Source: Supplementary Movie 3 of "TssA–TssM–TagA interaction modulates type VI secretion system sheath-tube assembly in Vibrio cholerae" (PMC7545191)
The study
The T6SS is a contractile needle-like machine; a sheath around an inner tube is built in the cytoplasm from a membrane complex and baseplate, contracts, and is then disassembled. The authors delete or overexpress T6SS components and image sheaths in live bacteria by widefield fluorescence.

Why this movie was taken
It is part of testing the protein TssA and its conserved N-terminal ImpA_N domain. All cells carry contractile sheaths labelled with VipA-sfGFP (sheath subunit; GFP shown in grayscale), on agarose pads. Three panels, left to right by label: ΔtssA (whole gene deleted); ΔImpA (taken from the text to be deletion of only the ImpA_N domain of TssA); Parental (intact TssA). From the methods: 10 s per frame, 5 min in total, time-lapses corrected for photobleaching. No clock is printed. The scale bar is unlabelled, probably 5 µm as in the figures.

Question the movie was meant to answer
Does removing TssA, or only its ImpA_N domain, change whether, how often and how sheath structures form over time, compared with parental cells?

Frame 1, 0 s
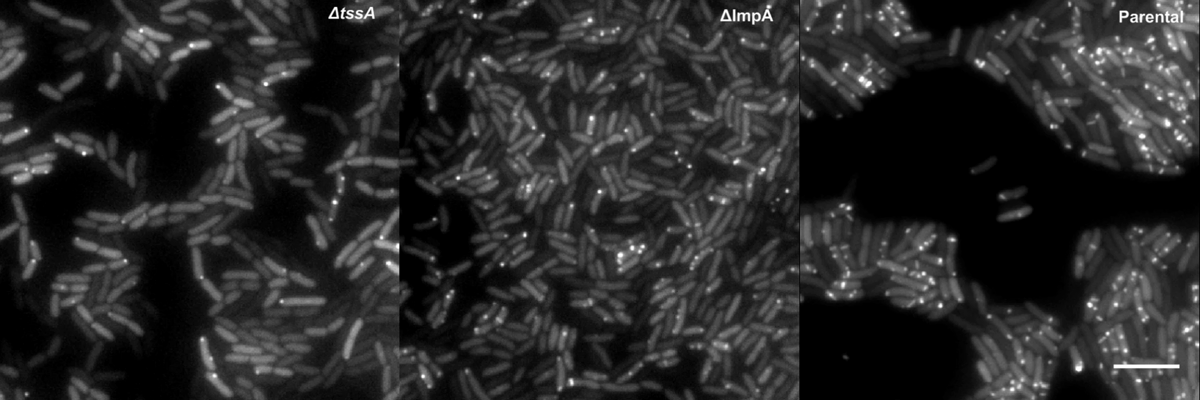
Each of these *Vibrio cholerae* cells can build a spring-loaded injection machine. A membrane complex and baseplate anchor it at the envelope, and VipA/VipB subunits polymerise from there into the cytoplasm as an extended sheath around an Hcp tube. From earlier work, assembly takes tens of seconds, contraction takes milliseconds and drives the tube outward, and the ATPase ClpV then recycles the subunits. VipA-sfGFP therefore reports both the free pool, as a diffuse cytoplasmic glow, and assembled sheath, as bright bars or spots. TssA is thought to help baseplate and sheath-tube assembly. The experiment asks whether cells need all of it, or its ImpA_N domain, to start and extend sheaths.

At the start, parental cells are already rich in assembled VipA: many hold one or several bright foci, and some hold short bars lying across the cell, as expected of sheaths anchored at the envelope. Most ΔtssA cells keep VipA diffuse, with spots in a minority, so subunits are available but seldom assembled. ΔImpA cells look intermediate, many with compact foci. One frame cannot tell growing sheaths from contracted ones or from inert aggregates, so the spots in both mutants may not be working machines; their turnover over time should help decide.

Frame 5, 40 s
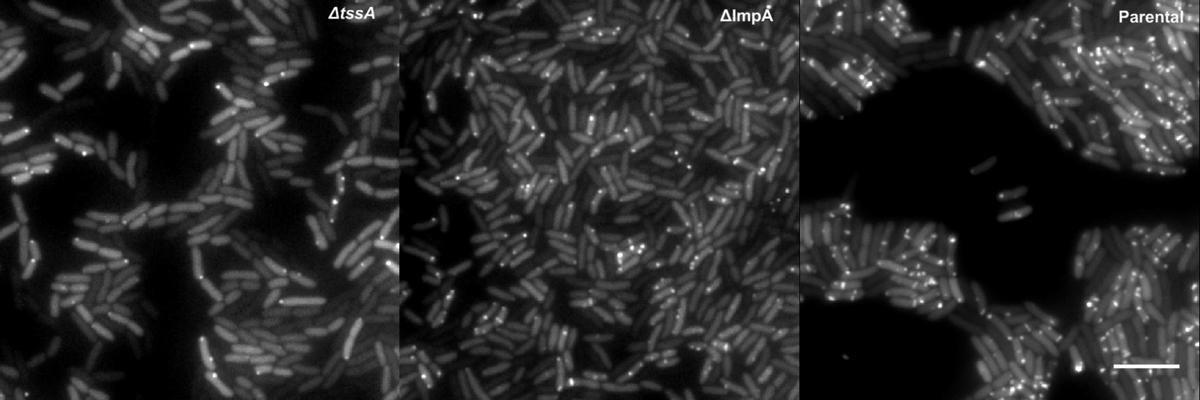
Parental cells are cycling their T6SS machines. In one cell near the colony edge, VipA gathers into a faint spot on an otherwise even side by 20 s, then becomes a bar lying across the cell by 40 s. A nearby dim cell gains a spot at 10 s that becomes a bar by 20 s. This stepwise growth fits a baseplate starting a sheath that polymerises toward the opposite envelope over tens of seconds. Other sheaths do the reverse: a bar in the neighbouring cell and one near the pole of an isolated cell end as compact spots, as expected if they contracted, although 10 s sampling cannot resolve the firing itself. Many other bright parental foci persist, probably contracted sheaths awaiting ClpV disassembly.

In both mutants, most foci stay where they were, and I see no clear spot-to-bar extension. ΔImpA VipA is not static, however: one cell gains two faint foci by 40 s, and a bright focus elsewhere has begun to fade. That suggests slow turnover or rare assembly, but 40 s is too short to exclude infrequent events.

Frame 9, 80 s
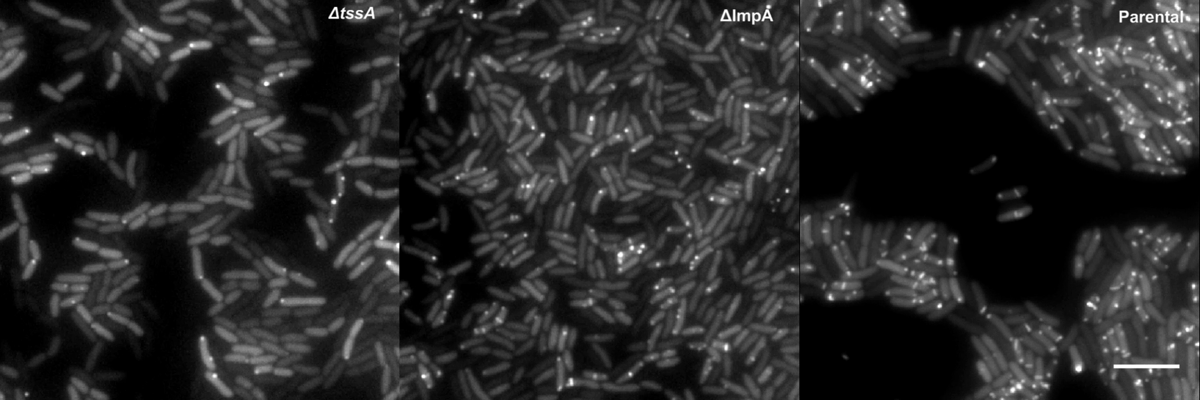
A single isolated parental cell now shows both halves of the T6SS cycle at once. Its polar VipA focus, which I read earlier as a contracted sheath, shrinks and dims from 40 s to 80 s, the gradual loss expected if ClpV is unfolding VipB and returning subunits to the pool. Meanwhile a new spot appears near midcell at 50 s and has become a bar across the cell by 60 s. Extension thus takes roughly 10–20 s, and the bar still stands at 80 s, so a sheath that has spanned the cell can wait, loaded, before firing. Released subunits may feed the new sheath, but these images cannot trace them. Another isolated cell, mostly diffuse until now, gains a bright polar focus by 70 s while its diffuse VipA falls by about a tenth at nearly constant total signal, as expected if the new structure draws on the pool. A colony-edge cell gains a bar by 60 s.

Most mutant foci keep their places. In ΔImpA, though, the cell with two new foci brightens them, and one broadens toward a bar by 80 s. A spot in another ΔImpA cell strengthens from 60 to 80 s, while the fading focus is nearly gone. These cells can assemble and lose VipA structures, but more slowly than parental cells.

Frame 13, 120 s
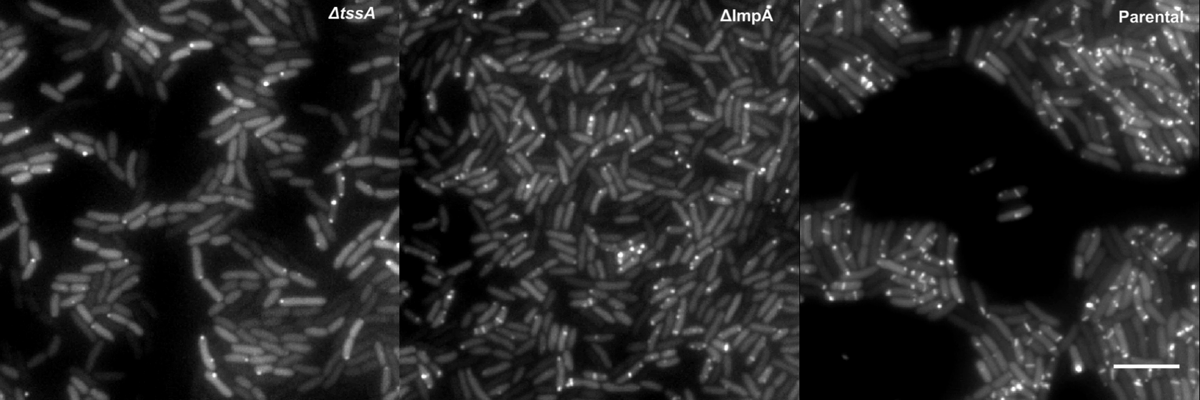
Parental cells keep starting and firing sheaths. In two dim colony cells, VipA spots lengthen into bars, one by about 100 s and another between 100 and 120 s, matching the 10–20 s extension seen earlier. In a brighter edge cell, a long bar running along the cell is compact by 120 s, probably contracted. The paired isolated cells differ: the upper one's sheath still stands after about 60 s, whereas the lower one's bar, present since 40 s, becomes a compact focus between 110 and 120 s. What triggers firing is not visible here.

The small curved isolated cell, which gained a polar focus by 70 s, changes abruptly at 110 s. The polar VipA lies off the pole against the side wall, and a new spot near the other end is lengthening across the cell by 120 s. Its diffuse glow does not fall further at this step.

Mutant VipA is assembling too, but slowly. In one ΔImpA cell, the spot that strengthened from 60 s is an oblique bar by 120 s; in another, the broadened structure becomes compact by about 120 s. One ΔtssA cell with evenly spread VipA gains a focus against one side at 110–120 s. Loss of ImpA_N therefore slows assembly rather than abolishing it.

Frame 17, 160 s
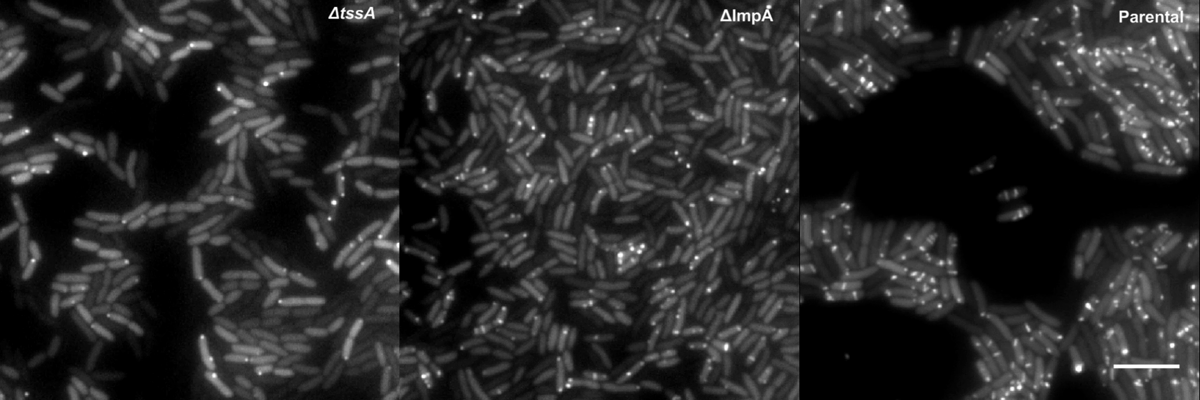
Parental cells can run several T6SS machines at once. In the upper of the paired isolated cells, one old sheath stands while VipA starts a second: a faint short bar at 130 s crosses the cell by 140 s and still stands at 160 s. The older sheath stays extended until 150 s, about 90 s after it formed, so its presence does not block new assembly. At 160 s it is already shorter and brighter, the first sign that it is contracting. In the partner cell, VipA that was compact at 120 s gives way to an oblique bar by 140 s, and additional bars are visible by 160 s.

In a dim colony cell pair, one bar shortens to a spot between 120 and 140 s, probably by contraction, while a neighbouring bar persists, so sheaths seem to fire individually.

The ΔImpA bar that grew from 60 s still spans its cell at 160 s, while the compact structure in the other ΔImpA cell fades, as contracted sheath does during disassembly. The new ΔtssA focus brightens without moving, and two adjoining ΔtssA cells each gain a focus by 160 s. VipA assembly thus continues in both mutants, but far more sparsely than in parental cells.

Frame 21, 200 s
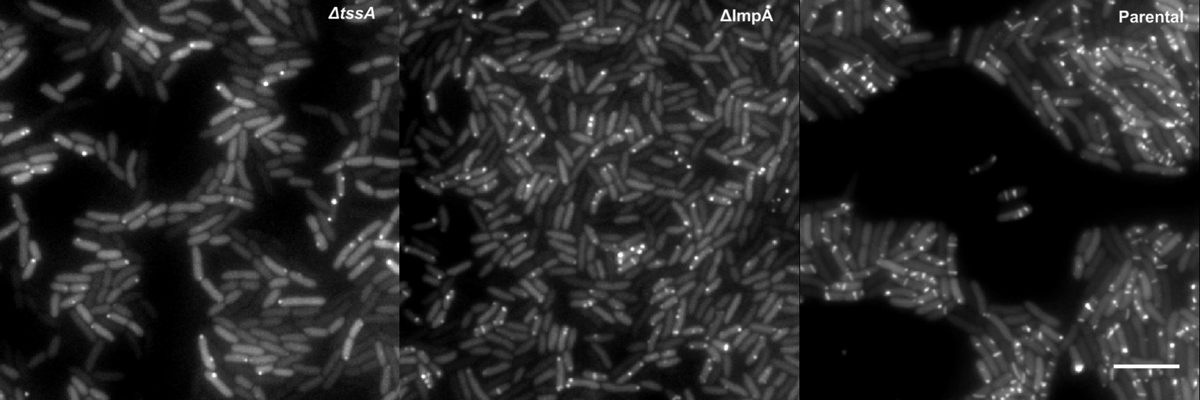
In the upper of the paired isolated parental cells, the older sheath contracts. By 170 s its VipA bar has shortened from about 0.7 to 0.5 µm and is about 60% brighter, as expected when a sheath packs into a shorter, wider form; a tilt could mimic this, but the new shape lasts to 200 s. It had stood for roughly 100 s. The younger sheath beside it stays extended, now for about 60 s, so sharing a cytoplasm did not make the two fire together.

Other parental sheaths also wait. A colony-edge sheath that spanned its cell by 170 s and several thin bars in dim colony cells remain extended to 200 s. Such sheaths spend longer waiting than the 10–20 s they take to extend, although those that fire within seconds would be missed at this frame rate. New assembly continues: beside a brighter elongated cell, a faint spot at 190 s is a short bar by 200 s.

The ΔtssA focus that appeared at 110–120 s has widened into a short bar across the cell by 200 s, taking most of 90 s where parental cells need 10–20 s. One ΔImpA bar still stands, and another ΔImpA cell starts a spot at its pole. TssA therefore seems to matter for how fast sheaths extend as well as how often.

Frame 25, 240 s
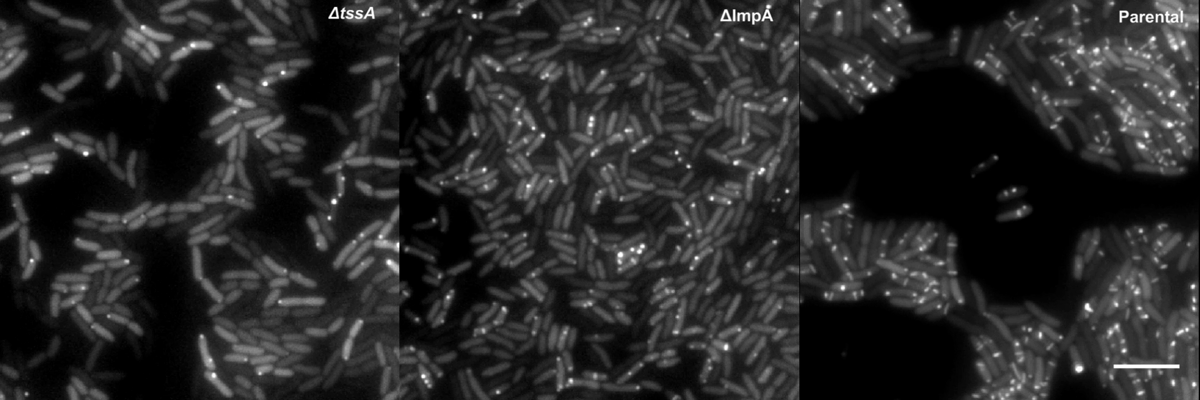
Long-waiting parental sheaths fire one by one. In the upper of the paired isolated cells, the younger bar shortens from about 0.7 to 0.5 µm and brightens between 210 and 220 s, after standing about 70 s. Its older neighbour, already contracted by 170 s, becomes still more compact by 230 s, probably by turning or by early disassembly. The two sheaths thus waited about 70 and 100 s and fired about 50 s apart. Both remain visible at 240 s, so VipA is not immediately returned to the pool.

A colony-edge sheath that had stood since 170 s likewise contracts between 210 and 220 s, and a thin bar in a dim lower-colony cell by 240 s. In another dim cell, a polar spot becomes a bar by 220 s and looks compact again by 240 s, so some sheaths wait only briefly.

Both mutants now complete the same sequence slowly. The ΔtssA bar spans much of its cell at 220 s, then collapses to a bright compact focus by 230 s that lies against one side at 240 s. The ΔImpA bar that grew from 60 s shortens and brightens by 230 s. These look like real contracting sheaths, so extension and contraction remain possible without TssA or its ImpA_N domain. Elsewhere in ΔImpA, the polar spot is lengthening into a short bar.

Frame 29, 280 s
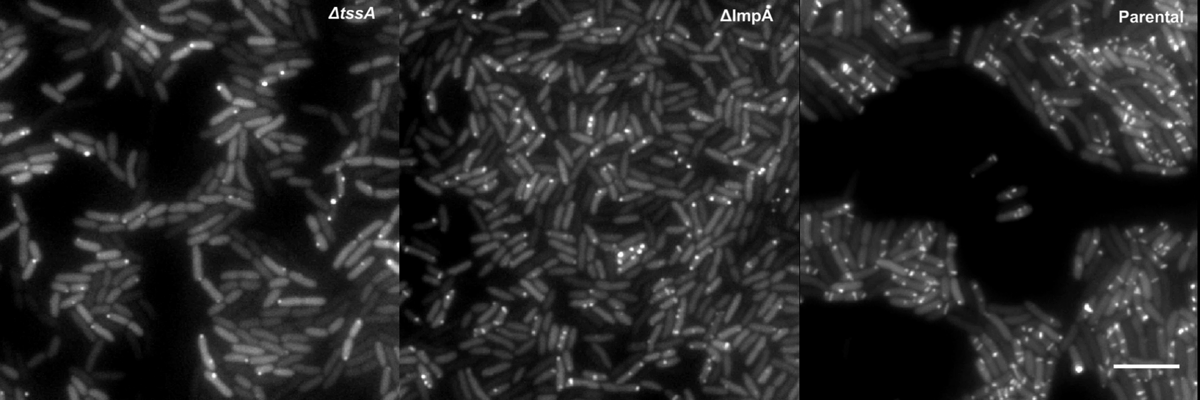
Parental cells are still firing and rebuilding sheaths after nearly five minutes, so the VipA cycle is sustained. In a cell lying along the colony edge, a sheath that appeared at 240 s stays extended through 270 s and is a compact spot at 280 s, a whole extension, wait and contraction within about 40 s. A thin bar in a dim lower-colony cell, standing since 170 s, contracts in the same 10 s step. The lower paired isolated cell's bar shortens between 240 and 250 s. In its upper neighbour, both contracted sheaths remain visible, the older more than 100 s after contraction and now starting to dim, so ClpV disassembly can be much slower than firing.

The small curved isolated cell brings a compact VipA focus from midcell to its pole by 260–270 s. This is probably a contracted sheath moving through the cytoplasm rather than a new assembly.

The contracted ΔtssA focus shrinks and fades from 250 to 280 s, consistent with recycling by ClpV. A second ΔImpA bar, which had lengthened slowly near a cell pole since about 90 s, becomes shorter and brighter by 270 s. The polar ΔImpA bar stays extended. Losing ImpA_N alone thus resembles losing TssA in slowing assembly, but more ΔImpA cells manage it.

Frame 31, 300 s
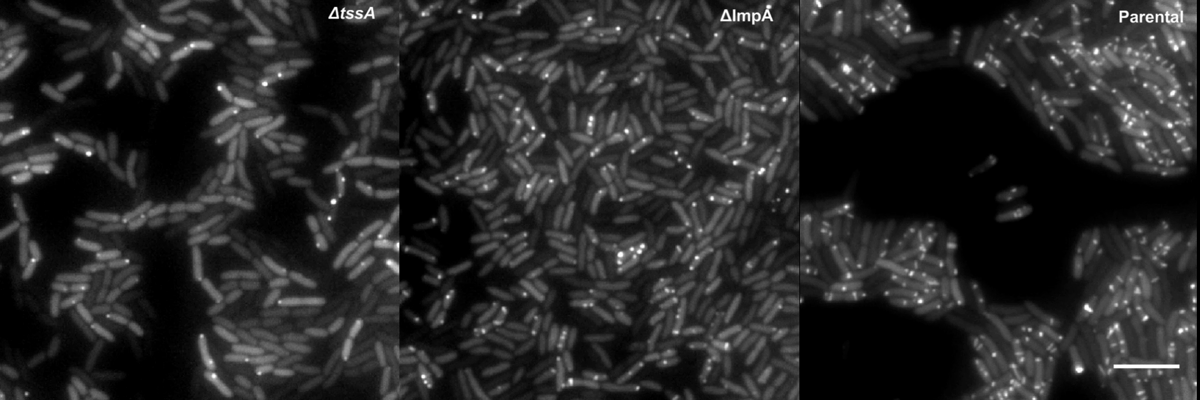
Parental cells are still running the full T6SS cycle as the recording ends. In a dim lower-colony cell, a VipA spot near the pole at 280 s becomes a short bar by 290–300 s, consistent with a new sheath extending. In a neighbouring cell, a bright short bar becomes compact by 300 s, probably by contraction. Several thin bars in the dim colony cells stay extended, one of them since about 140 s. In the upper paired cell, both contracted sheaths keep dimming, the younger about 80 s and the older about 130 s after contraction, supporting slow ClpV disassembly.

The contracted ΔtssA focus has gone by 300 s, completing a cycle from diffuse VipA through bar and compact focus back to diffuse in about three minutes. Such a cycle is exceptional in ΔtssA; most of its foci simply persist. ΔImpA cells form and lose VipA structures more often, roughly one-fifth as often as parental cells for the same cell area. Where bars form in either mutant, they take of the order of 100 s to extend rather than 10–20 s. TssA, including its ImpA_N domain, therefore supports frequent and fast assembly but is not strictly required for a sheath to extend and contract. VipA-sfGFP alone cannot tell whether the lasting mutant foci are stalled sheaths or aggregates.

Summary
*Vibrio cholerae* builds the T6SS sheath on an envelope-anchored baseplate. VipA leaves the diffuse pool, polymerises across the cell, and is later contracted and recycled. Parental cells ran this cycle throughout. In isolated cells, spots became cell-spanning bars within about 10–20 s (50–60 s and again near 130–140 s). Two sheaths sharing one cell contracted separately, by about 170 s and between 210 and 220 s, each shortening from about 0.7 to 0.5 µm and brightening. Their remains were still dimming about 130 and 80 s later, consistent with slow disassembly by ClpV, which is not imaged. Assembly and contraction continued to 300 s.

ΔtssA cells kept VipA mostly diffuse, with foci in a minority, and most foci persisted. One ΔtssA cell nevertheless completed a slow cycle: a spot at 110–120 s, a bar by 200–220 s, a compact focus by 230 s, and none by 300 s. ΔImpA cells carried more foci and turned them over more often. Two of their bars lengthened over about 100 s and then contracted, by 230 s and 270 s.

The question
The movie answers this largely. Removing TssA or only ImpA_N makes sheath formation rarer and slower, without abolishing it. For the same cell area, new VipA structures appeared roughly five times less often in ΔImpA than in parental cells, and only a handful appeared in ΔtssA. These counts are approximate, because crowded parental foci, moving foci and bright ΔtssA cytoplasm all affect detection. Where mutant bars formed, extension took of the order of 100 s, against 10–20 s. An earlier *V. cholerae* study also found mostly sheath spots and few full cycles without TssA, with polymerisation falling from 23 to 3 nm/s (PMC6745524). ImpA_N therefore appears necessary for normal frequency and speed of assembly, but not for contraction. VipA-sfGFP cannot tell stalled sheaths from aggregates. Complementation and protein-level controls are not shown here.

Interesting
Extended parental sheaths waited very different times: about 30 s in a colony-edge cell, about 70 and 100 s in one isolated cell, and more than 150 s in a dim colony cell. In earlier work most sheaths contracted within 5 s of full assembly, while about a quarter lost TssA from the distal end and then stayed extended (PMC6745524), so waiting may follow TssA release. Confidence is high for long waiting and low for the cause. Faster imaging with labelled TssA could test it.

ΔImpA cells form more VipA structures than ΔtssA cells, yet extend them about as slowly. The remaining TssA region may still help initiation while ImpA_N is needed for fast extension; expression differences are an alternative. Confidence is moderate for the difference and low for its meaning. Match VipA and TssA levels, measure growth rates at shorter intervals, photobleach foci to measure exchange, and test baseplate colocalisation.

In the small curved parental cell, diffuse VipA fell by about 15% between 60 and 100 s as a polar focus formed, with little change in total signal. Assemblies may compete for a finite pool, but focus or movement could contribute, especially after 100 s. Confidence is low. Measure total and diffuse VipA through z-stacks while titrating VipA/VipB expression.

